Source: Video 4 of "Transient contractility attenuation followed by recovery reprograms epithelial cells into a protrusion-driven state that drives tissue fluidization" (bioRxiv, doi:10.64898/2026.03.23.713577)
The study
The authors treat MDCK epithelial cells (dog kidney line) with blebbistatin, a myosin II inhibitor, for 16 h, wash it out, allow 4 h recovery and reseed the cells. They then study cell shape, mechanics, ERK signalling and collective movement. Control cells get DMSO and the same washout.

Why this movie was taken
It is part of the description of fully confluent monolayers with no free edge. Left panel: DMSO washout; right panel: blebbistatin washout. Cells were reseeded at near-confluent density on collagen-coated glass and cultured for 24 h before imaging; no drug is present during filming. All cells express EKAREV-NLS, a nuclear FRET biosensor of ERK activity, so each coloured spot is a nucleus; cell outlines are not shown. Hue gives the FRET/CFP ratio (ERK activity) and brightness the FRET-channel intensity. No colour bar is in the frames; warm colours probably mean higher activity, but this is not stated in the text. Confocal, 20× objective, one frame per 5 min, printed clock 0 to 480 min. Scale bar 200 µm.

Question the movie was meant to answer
How do ERK activity and the positions of nuclei change over time in a confluent monolayer, and do the two conditions differ?

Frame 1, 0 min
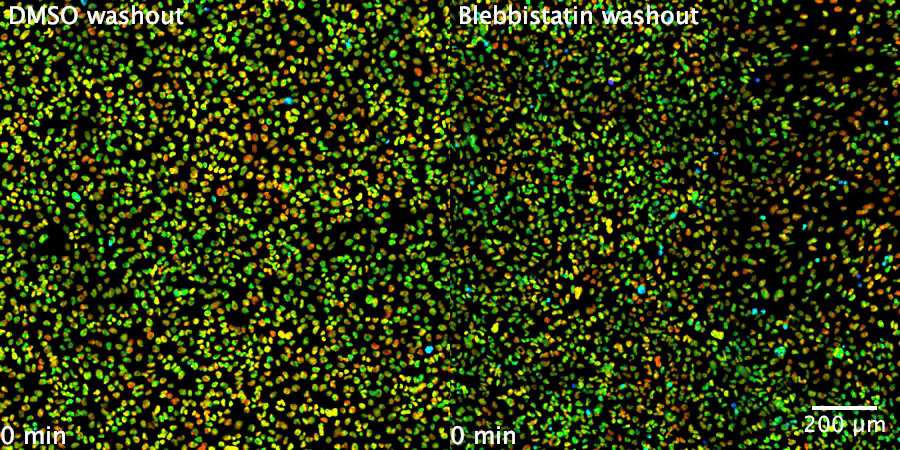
MDCK cells form an epithelial sheet in which cadherin junctions couple each cell's actomyosin to its neighbours', so pulling by one cell stretches the next. In migrating MDCK sheets, stretch activates ERK through EGFR, and ERK in turn promotes contraction, letting activity travel from cell to cell as waves that guide movement. EKAREV-NLS reports the balance of ERK phosphorylation and dephosphorylation in each nucleus. With the drug gone, the experiment asks whether a past period of myosin II inhibition still alters this mechanochemical loop in a sheet with no free edge.

At the start, control cells are fairly evenly packed, and nuclei with different ERK ratios are intermingled, with only loose patches of similar activity. The blebbistatin-washout sheet is less uniform: small, crowded nuclei, mostly with lower ratios, grade into a sparse region where nuclei are well separated, often elongated, and more often at the presumed high-ERK end. Cells there are probably spread thin and under more tension, although unlabelled outlines leave real gaps possible, and uneven reseeding could explain the density difference. Scattered compact, very low-ratio spots are probably dying or extruded cells. A few large, lumpy nuclear clusters could be multinucleate cells from blocked cytokinesis, or simply piled-up cells. One frame cannot reveal waves or flow.

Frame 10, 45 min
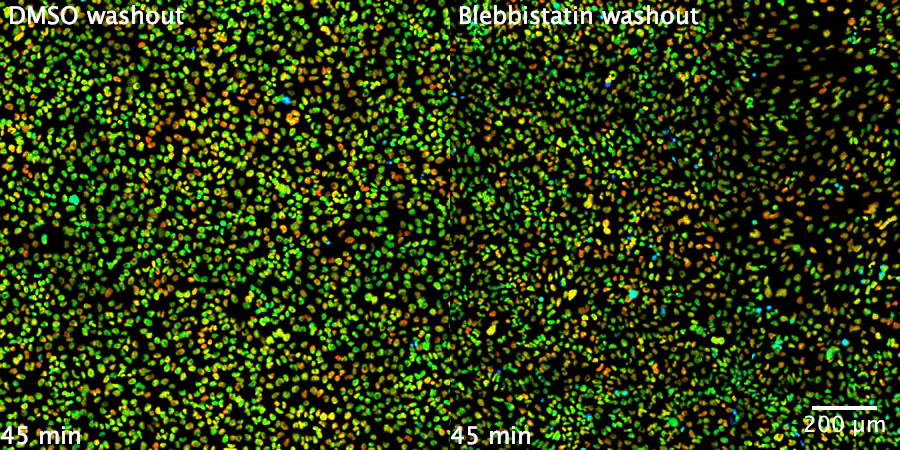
The two sheets already behave differently. In the control, ERK activity eases across most of the sheet, most clearly along one flank, while a loose group of higher-ratio nuclei becomes more distinct in the upper part. Its nuclei shift by only about 7 µm, so signalling changes inside nearly stationary cells. Neighbours changing together fits local coupling through stretch and EGFR ligands, but no front can yet be followed well enough to call this a wave.

After blebbistatin washout, the cells flow. Nuclei move about 20 µm in 45 min, and up to about 36 µm in the fastest places, together with their neighbours: cells at the inner margin of the sparse region stream toward the upper edge, while crowded cells farther in and in mid-sheet move the opposite way. Cells can only slide past each other like this if they keep crawling while packed together. The sparse region does not fill, and it still holds more high-ratio nuclei than the crowded cells below it. One compact low-ratio body crosses roughly 650 µm of this sheet at about 14 µm/min, too fast for epithelial crawling. It is probably a detached cell, supporting the earlier reading that some such spots are dying or extruded cells.

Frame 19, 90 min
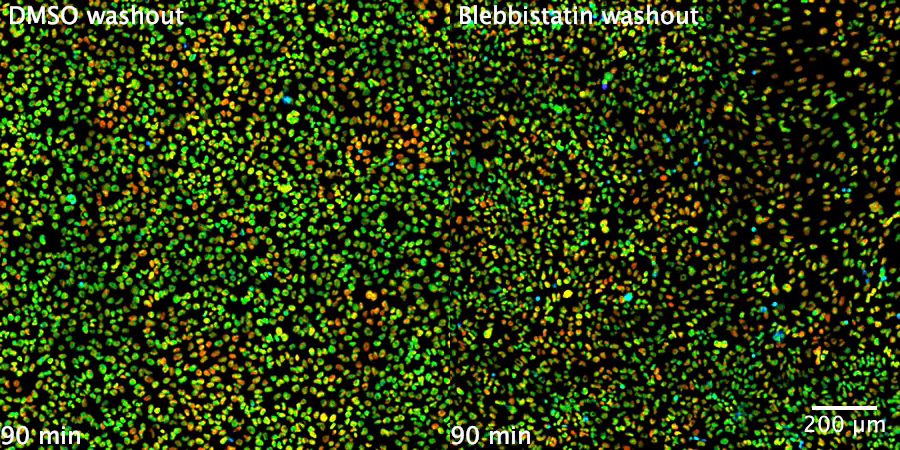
ERK activity is now relocating across the control sheet while the cells carrying it stay almost in place. The higher-ratio group in the upper sheet has broken up and its middle has dropped, while new patches have formed on either side and in the lower sheet. Two large nuclear clusters show switching in place: one near the old group falls from high to lower ratio within about 15 min, while another further down rises abruptly between 70 and 75 min and stays high. Changes this fast fit shifts in the kinase–phosphatase balance, not cell movement. The split could reflect activity spreading outward through stretch or EGFR ligands, but separate local bursts would look similar.

After blebbistatin washout, patches also come and go, notably along the crowded flank and where the sparse region meets denser cells, but one mid-sheet patch persists throughout. These cells keep flowing, about 19 µm in 45 min against 7 µm in the control, and in the same opposed streams as before. The sparse region does not fill because cells along its inner margin run past it toward the upper edge, and those in its upper part drift inward, away from it. Neither sheet shows a clear travelling ERK front yet.

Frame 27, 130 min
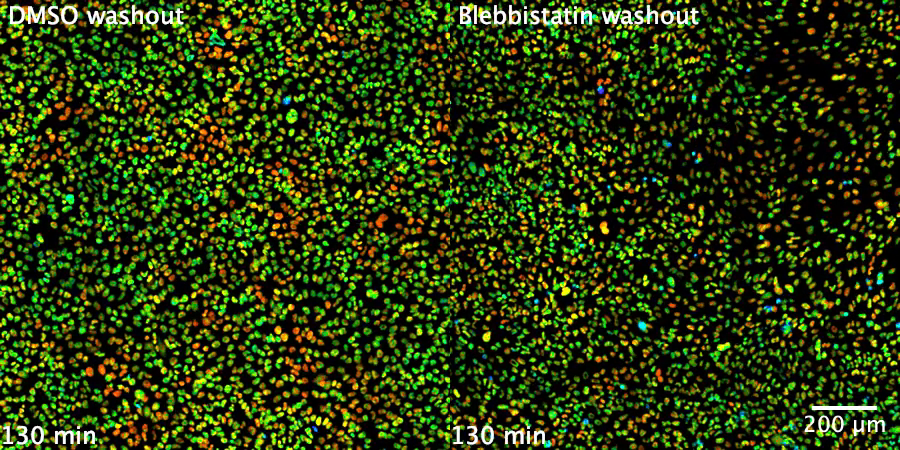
ERK activity now seems to pass between cells in the control sheet. One high-ratio group gives way to successive groups nearer one flank of the upper sheet, then fades there. A second, mid-sheet group shifts the same way at about 3 µm/min, while landmark nuclei stay almost still. This favours relay through stretch or EGFR ligands over cell flow, although sequential local bursts remain possible. Other patches appear in the lower sheet and on the opposite flank, so there is no single sheet-wide front. The control sheet is also gaining nuclei, about 11% since the start, probably through division.

After blebbistatin washout, the nuclear count is unchanged and the cells keep streaming, with the crowded mid-sheet moving toward the lower sheet as the inner margin moves up. The mid-sheet ERK patch I called persistent fades by about 110–115 min, so it was only longer-lived. Higher ratios become more dispersed, with no comparably large travelling group, hinting at weaker coordination; uneven density could also contribute.

By 125–130 min, a few high-ratio nuclei lie beside very low-ratio bodies in both sheets. In MCF10A epithelia, apoptotic cells trigger ERK waves in their neighbours (PMC11308913), but death is not established here, and the control patch was partly active beforehand.

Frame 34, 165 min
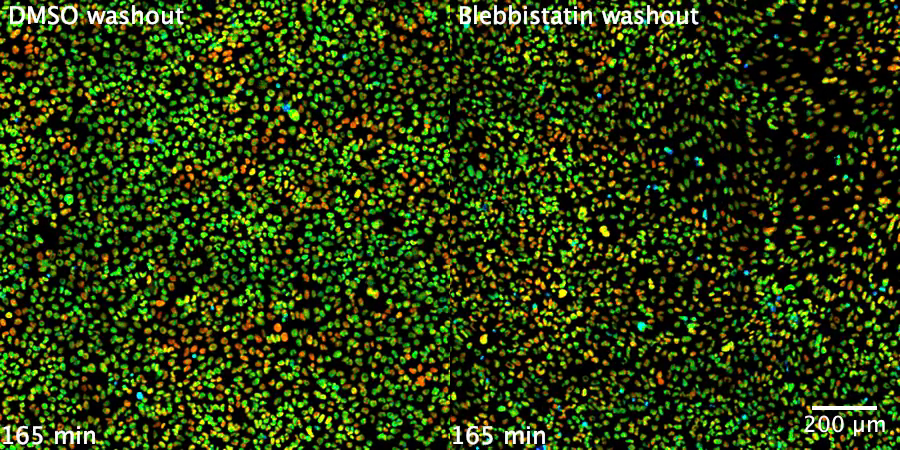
One control cell appears to enter mitosis. A very large, lobed nucleus loses its outline at about 135 min, and by 140 min the nuclear sensor fills a broad cell body, as expected when the nuclear envelope breaks down; by 165 min the cell has drawn in to an oval without dividing. Its size suggests a polyploid or multinucleate cell. A normal-sized neighbour disperses its sensor in the same way at about 155 min. Division would explain why this sheet keeps gaining nuclei.

ERK activity in the control keeps relocating without a shared direction. The mid-sheet group breaks up by about 155 min, and another rises beyond it toward the upper flank. In the lower sheet, a column of high-ratio nuclei gives way to a band lying across it. Landmark nuclei barely move, so relay or separate bursts remain possible.

After blebbistatin washout, higher ratios stay dispersed while the cells flow about 16 µm in 35 min. A column of cells beside the sparse region's inner edge now streams toward the lower sheet at about 0.6 µm/min, and nuclei gather in a denser band below the sparse region.

A very low-ratio body beside a briefly high-ratio spot at 155–160 min could come from a body moving between channel exposures.

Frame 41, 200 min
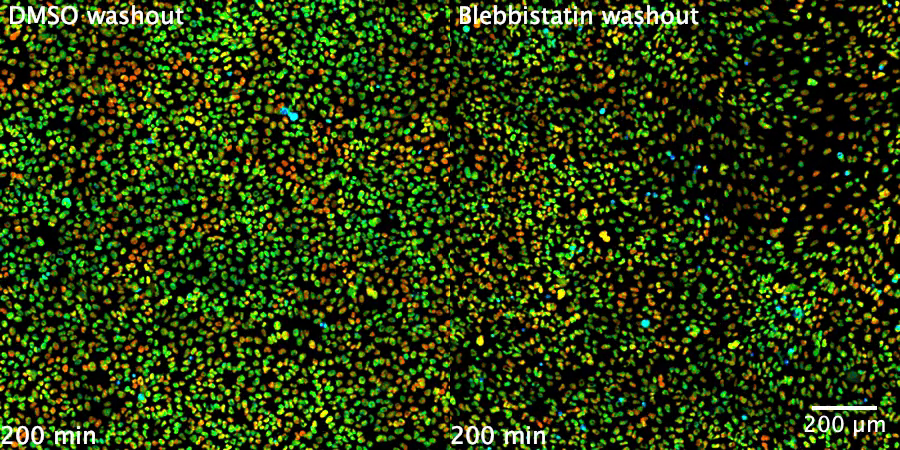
The giant control cell that lost its nuclear outline fails to divide. It rounds up, then contracts into a compact, irregular body at 180–185 min and falls to a very low ratio by 190 min. That order fits death during or after a failed mitosis, with sensor cleavage or loss of phosphorylation, though no death marker is present. Its normal-sized neighbour does divide: one dispersed nucleus becomes two by about 180–185 min. Some nuclei near the giant cell were already active before its drop, so its collapse did not start their ERK response.

Elsewhere in the control, ERK activity is handed over within nearly stationary cells. High-ratio nuclei in an upper corner are joined by others farther in, forming a broad patch by 200 min, while the lower band falls and two landmark clusters in it drop in place from about 175 min. Relay or separate bursts could build the new patch.

After blebbistatin washout, the crowded mid-sheet group weakens while smaller groups rise along the sparse region. One, beside a low-ratio body, stays high from 180 to 200 min, fitting, without proving, a neighbour response to a dying cell. Streams continue beside and below the sparse region, which stays open, while the lower sheet begins to thin.

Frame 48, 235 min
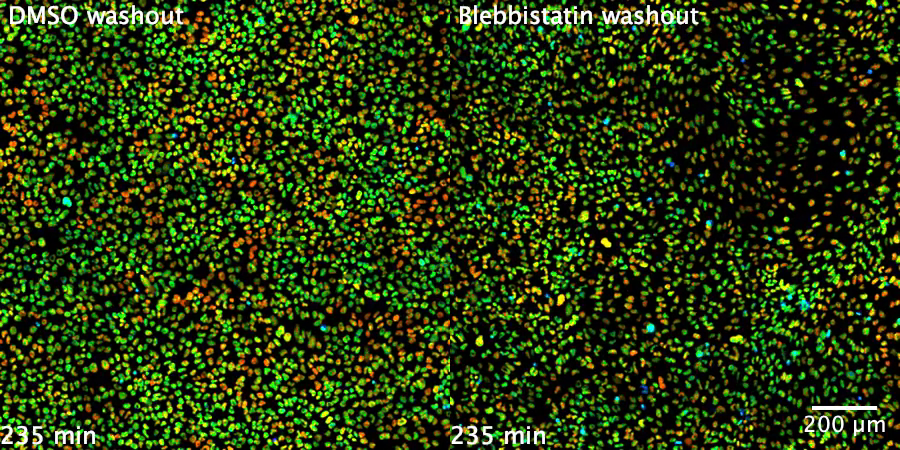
Control cells continue to pass ERK activity across nearly stationary neighbours. The upper-corner group fades as higher ratios rise farther into the sheet. The mid-sheet group weakens, and from about 210 min successive patches appear nearer one flank, where a compact group is distinct by 225 min. Spacing of a few micrometres per minute again favours relay over cell flow, although new groups in the lower sheet could be independent bursts.

The collapsed giant cell in the control dims from about 215 min, and by 235 min ordinary nuclei show through and around the place it occupied. The rise in ratio there therefore comes from sheet cells, not from the cell recovering; it has probably died and is being shed or broken up.

After blebbistatin washout, the high-ratio neighbours of the low-ratio body stay high until about 225 min, then ease by 235 min while the body remains and drifts along with them, so any response to it was temporary. Mid-sheet ratios also fall, while nuclei at the lower outer flank rise. Cells flow about 16 µm in 35 min, and a dense band has built up below the sparse region, which is still open.

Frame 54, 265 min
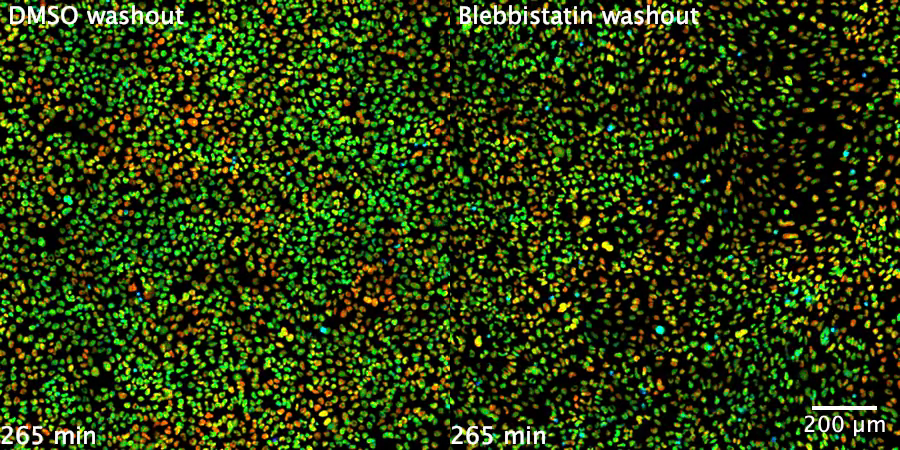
ERK activity is again changing within nearly stationary control cells. The compact group I had followed to one flank fades between about 245 and 255 min, and much of that flank falls to lower ratios. From about 245 to 250 min a tight group switches on farther down, between that flank and the lower sheet, and intensifies through 265 min. Nearby lower-sheet cells were already active, so relay is possible, but it appears largely in place and could be a local burst. The upper mid-sheet group, by contrast, outlasts the interval.

After blebbistatin washout, the flow starts to close the sparse region. Cells in the dense band below it move outward and upward by about 25 µm in 30 min, and the number of nuclei in the sparse region rises by about a tenth, mostly along its lower edge. ERK activity also appears to move inward from the lower outer flank: higher ratios there recede while more crowded cells just below the sparse region rise, over roughly 100–200 µm in 30 min. That is several times farther than the cells themselves travel, so it is this sheet's best candidate for relay so far, although responders remain interspersed with low-ratio nuclei. Crowding therefore does not prevent ERK activation.

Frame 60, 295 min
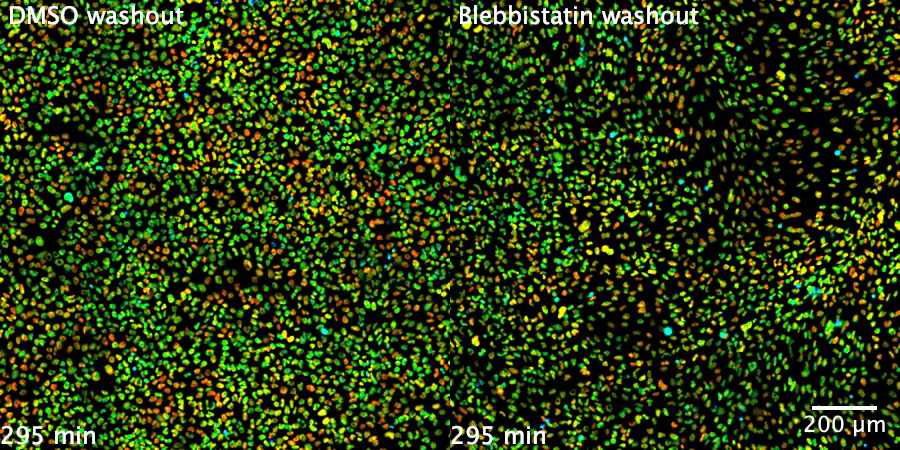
Control cells are relaying ERK activity over longer distances while staying nearly still themselves. The tight group that I said had switched on largely in place, and might be a local burst, now looks more like a relay. Its original members fall to lower ratios from about 270–275 min as cells progressively farther up the sheet rise, reaching roughly 200 µm away by 295 min. At about 6 µm/min this far outpaces the nuclei, which shift about 7 µm, fitting activation passed on by stretch or EGFR ligands, with earlier responders deactivating behind. The upper mid-sheet group also dims, and another becomes distinct nearer the upper edge from about 285 min; that jump could be relay or a separate burst.

After blebbistatin washout, crowded cells below the sparse region remain active in a scattered pattern, but I see no clear further inward advance, weakening the relay I proposed there. These same cells are moving: they sweep outward and upward along the lower edge of the sparse region at 0.6–1 µm/min and keep adding nuclei to it, while the crowded upper corner on the opposite flank thins. Density is thus being redistributed by collective flow while much of that opposite flank stays low in ERK.

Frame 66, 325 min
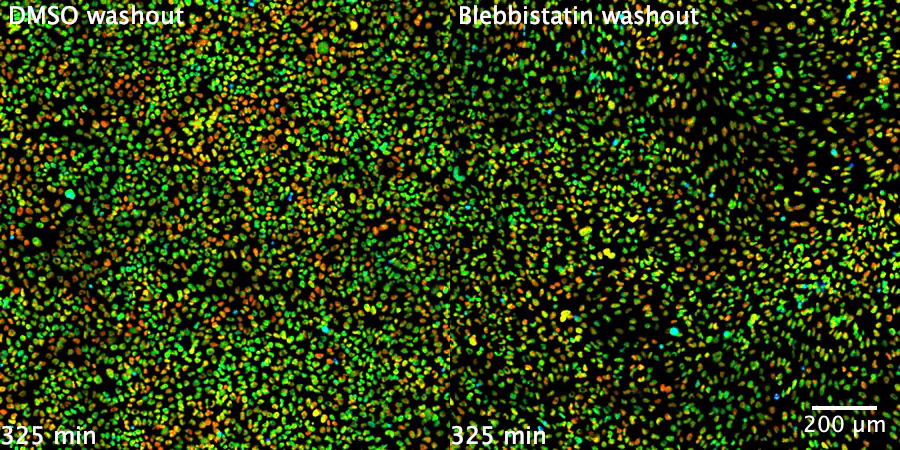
Control cells keep handing ERK activity on while staying nearly in place. The group near the upper edge gives way to higher ratios farther into the sheet, which form a broad patch by 315–325 min. The relay that was advancing up from the lower sheet may feed the same patch, but I cannot trace two fronts meeting. Behind it, much of that flank falls to lower ratios, apart from a compact group distinct from about 315 min. The lower-sheet group subsides by 310 min, while another rises near an upper corner. Deactivation behind new responders fits relay followed by a refractory period, though local bursts could look similar. The sheet now holds about 27% more nuclei than at the start, and they are smaller, so its cells are packing closer.

After blebbistatin washout, the crowded cells below the sparse region ease toward lower ratios, most clearly by 325 min, without an obvious successor group. That activation was therefore transient and further weakens the inward relay I proposed. The cells themselves keep streaming into the sparse region, which gains about another tenth in nuclei, while the total count stays flat, so this sheet changes by moving its cells and not by adding to them.

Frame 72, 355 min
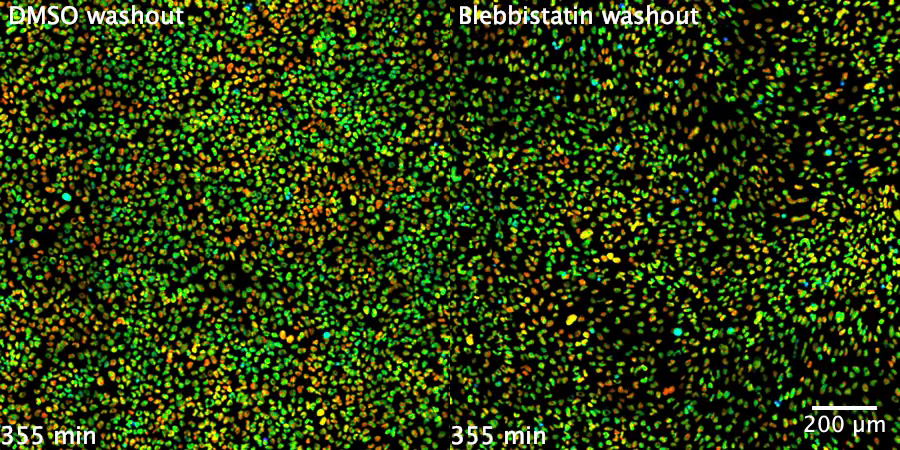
ERK activity in the control sheet is handed deeper into the monolayer while its cells barely move. The broad upper patch persists to about 330 min, then loses intensity, and higher ratios become concentrated in a mid-sheet group that is clear from about 340 min and compact by 355 min. Some of its cells were already active at the start, so relay is plausible but local amplification is not excluded. Upper-sheet cells to one side of the fading patch show mostly low ratios. A small flank group beside a long-lasting low-ratio body peaks around 335–345 min and then eases while the body remains, so any response to it is again transient.

After blebbistatin washout, a mid-sheet group rises modestly around 345 min and partly subsides, without a traceable front. Two strongly elongated nuclei in the remaining open space, just ahead of the advancing dense cells, stay at higher ratios throughout, fitting sustained stretch, although tension is not measured. Cells below them continue to sweep outward and upward, about 20 µm in 30 min, so the dense band advances and the sparse region keeps filling.

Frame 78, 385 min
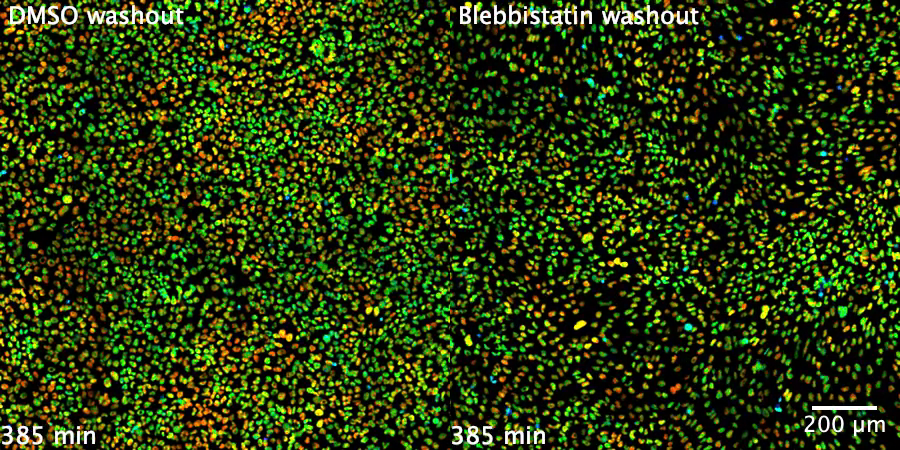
The control monolayer redistributes ERK activity again while its cells stay almost still. The compact mid-sheet group weakens from about 370 min and has largely dispersed by 385 min, while a lower-sheet group strengthens and higher ratios persist or rise on both flanks. Losses and gains at separate sites fit local activation and shutdown; no single front links them, so relay is not established here. A large, bright nucleus or cluster on one flank, very low in ratio until about 375 min, returns toward its neighbours' ratios in place by 385 min as it becomes larger and rounder. That argues against death for this body and fits a reversible state, perhaps rounding for mitosis, or an overlying body.

After blebbistatin washout, crowded cells at the outer flank ease toward lower ratios, while the elongated boundary nuclei remain higher. Lower-sheet landmarks drift together by about 25–30 µm, including a low-ratio body, part of the stream that has been sweeping below and up into the sparse region. The sparse region now holds about a third more nuclei than at the start, and the crowded upper corner on the opposite flank has lost over a quarter of its own.

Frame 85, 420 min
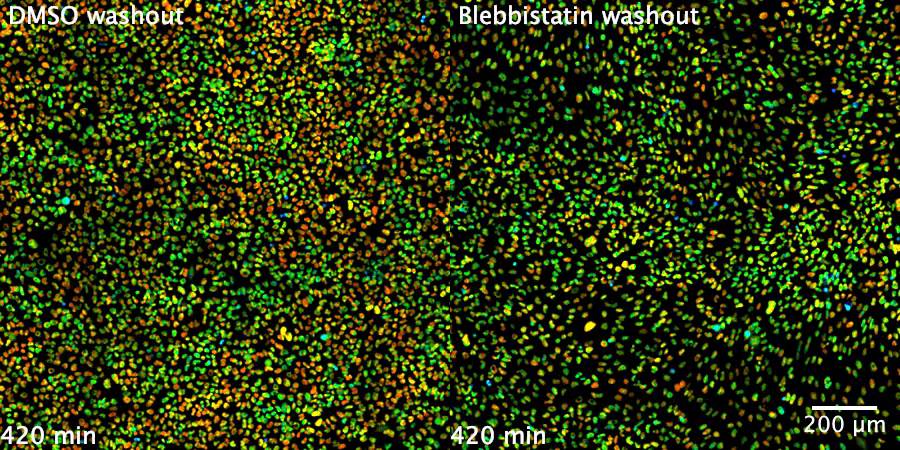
ERK activity rises through the whole control sheet while its nuclei barely move. The compact lower group loosens, and from about 400 min the share of nuclei at the highest ratios climbs in every part of the sheet, by about two fifths overall by 420 min. Recruitment through stretch or EGFR ligands is plausible, but with no single front a shared cue, such as a change in medium or cell density, is also possible; the treated sheet shows no such rise. A large flank nucleus or cluster falls to a very low ratio in place between about 390 and 400 min.

After blebbistatin washout, activity stays scattered. As the dense cells arrive, the two elongated boundary nuclei shorten and ease to intermediate ratios by about 410 min, which fits release from stretch. In the crowded outer flank, one large nucleus drops in ratio from about 395 min and shrinks to a compact body by 410 min, fitting death better than the reversible drop on the control flank. A few neighbours show high ratios from about 400 min, possibly a response to it. A low-ratio body moves about 85 µm, against roughly 30 µm for a nearby landmark nucleus, so it is probably loosely attached and a poor flow marker.

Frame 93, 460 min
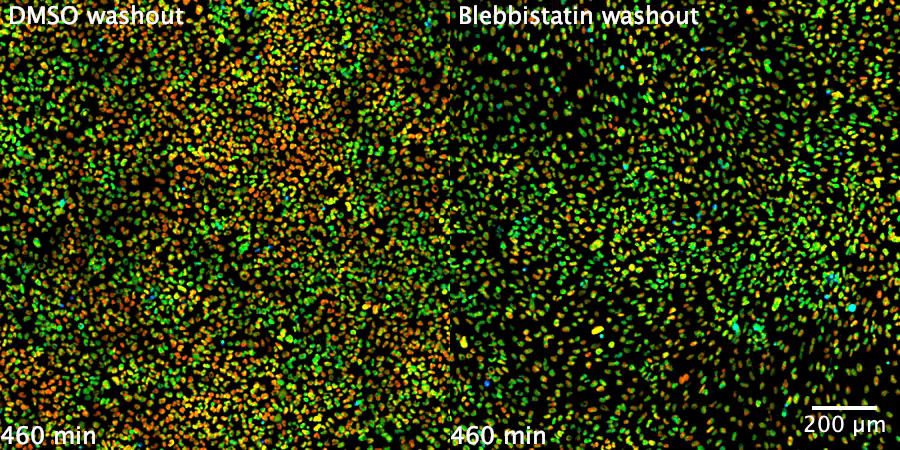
The control sheet holds a sheet-wide rise in ERK activity, strongest in a broad upper-to-mid-sheet domain, while its nuclei barely move. Cells in the mid-sheet form a tighter high-ratio group by 435–440 min, and higher ratios then extend toward the upper sheet by 455–460 min. Many cells on the outer upper flank are at lower ratios for part of the interval. Recruitment beside local deactivation fits relay through stretch or EGFR ligands, but many of these cells were already partly active and I cannot trace one front. The lower sheet stays active separately, and a group near its outer corner strengthens late, again arguing against one sheet-wide wave.

After blebbistatin washout, high-ratio nuclei stay scattered. Crowded mid-sheet cells, and some in the former sparse region, are at lower ratios, with no coherent successor group. The cells flow faster than midway through the movie, about 21 µm in 40 min and up to nearly 1 µm/min, turning below the former sparse region, climbing its outer side and crossing its upper part. That region gains about an eighth more nuclei and is no longer clearly sparse, while the opposite upper corner thins.

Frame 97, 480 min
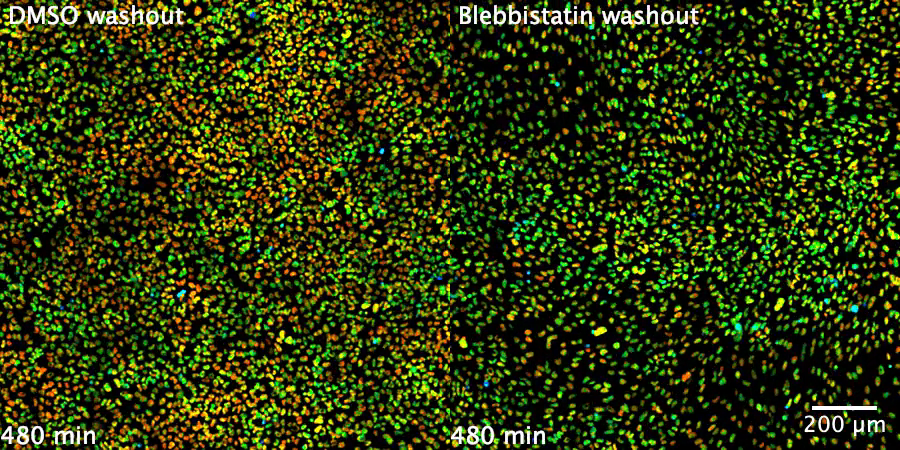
The control sheet ends as it has behaved throughout, with ERK activity changing inside cells that barely move. The tight mid-sheet group loosens from about 470 min, and by 480 min higher ratios are spread more toward its inner side and an upper corner; gradual deactivation with local recruitment fits, but no front is traceable. Activity overall stays well above its level earlier in the movie, in a sheet that now holds about a third more nuclei. Some cells beside a low-ratio body that appears around 475 min have high ratios at 480 min, though a few were already raised. Another body, fixed from 465 min, has mostly low-ratio neighbours, so such bodies do not reliably trigger ERK.

After blebbistatin washout, activity still flickers in scattered nuclei, and a small high-ratio group on the crowded flank eases. The flow continues, and the sheet's density pattern has been rearranged: the once sparse region holds about half again as many nuclei as at the start, while the opposite upper corner and the lower sheet have each lost over a third. Over 8 h, control cells mostly stay put with locally spreading ERK activity, whereas treated cells stream collectively with more dispersed activity.

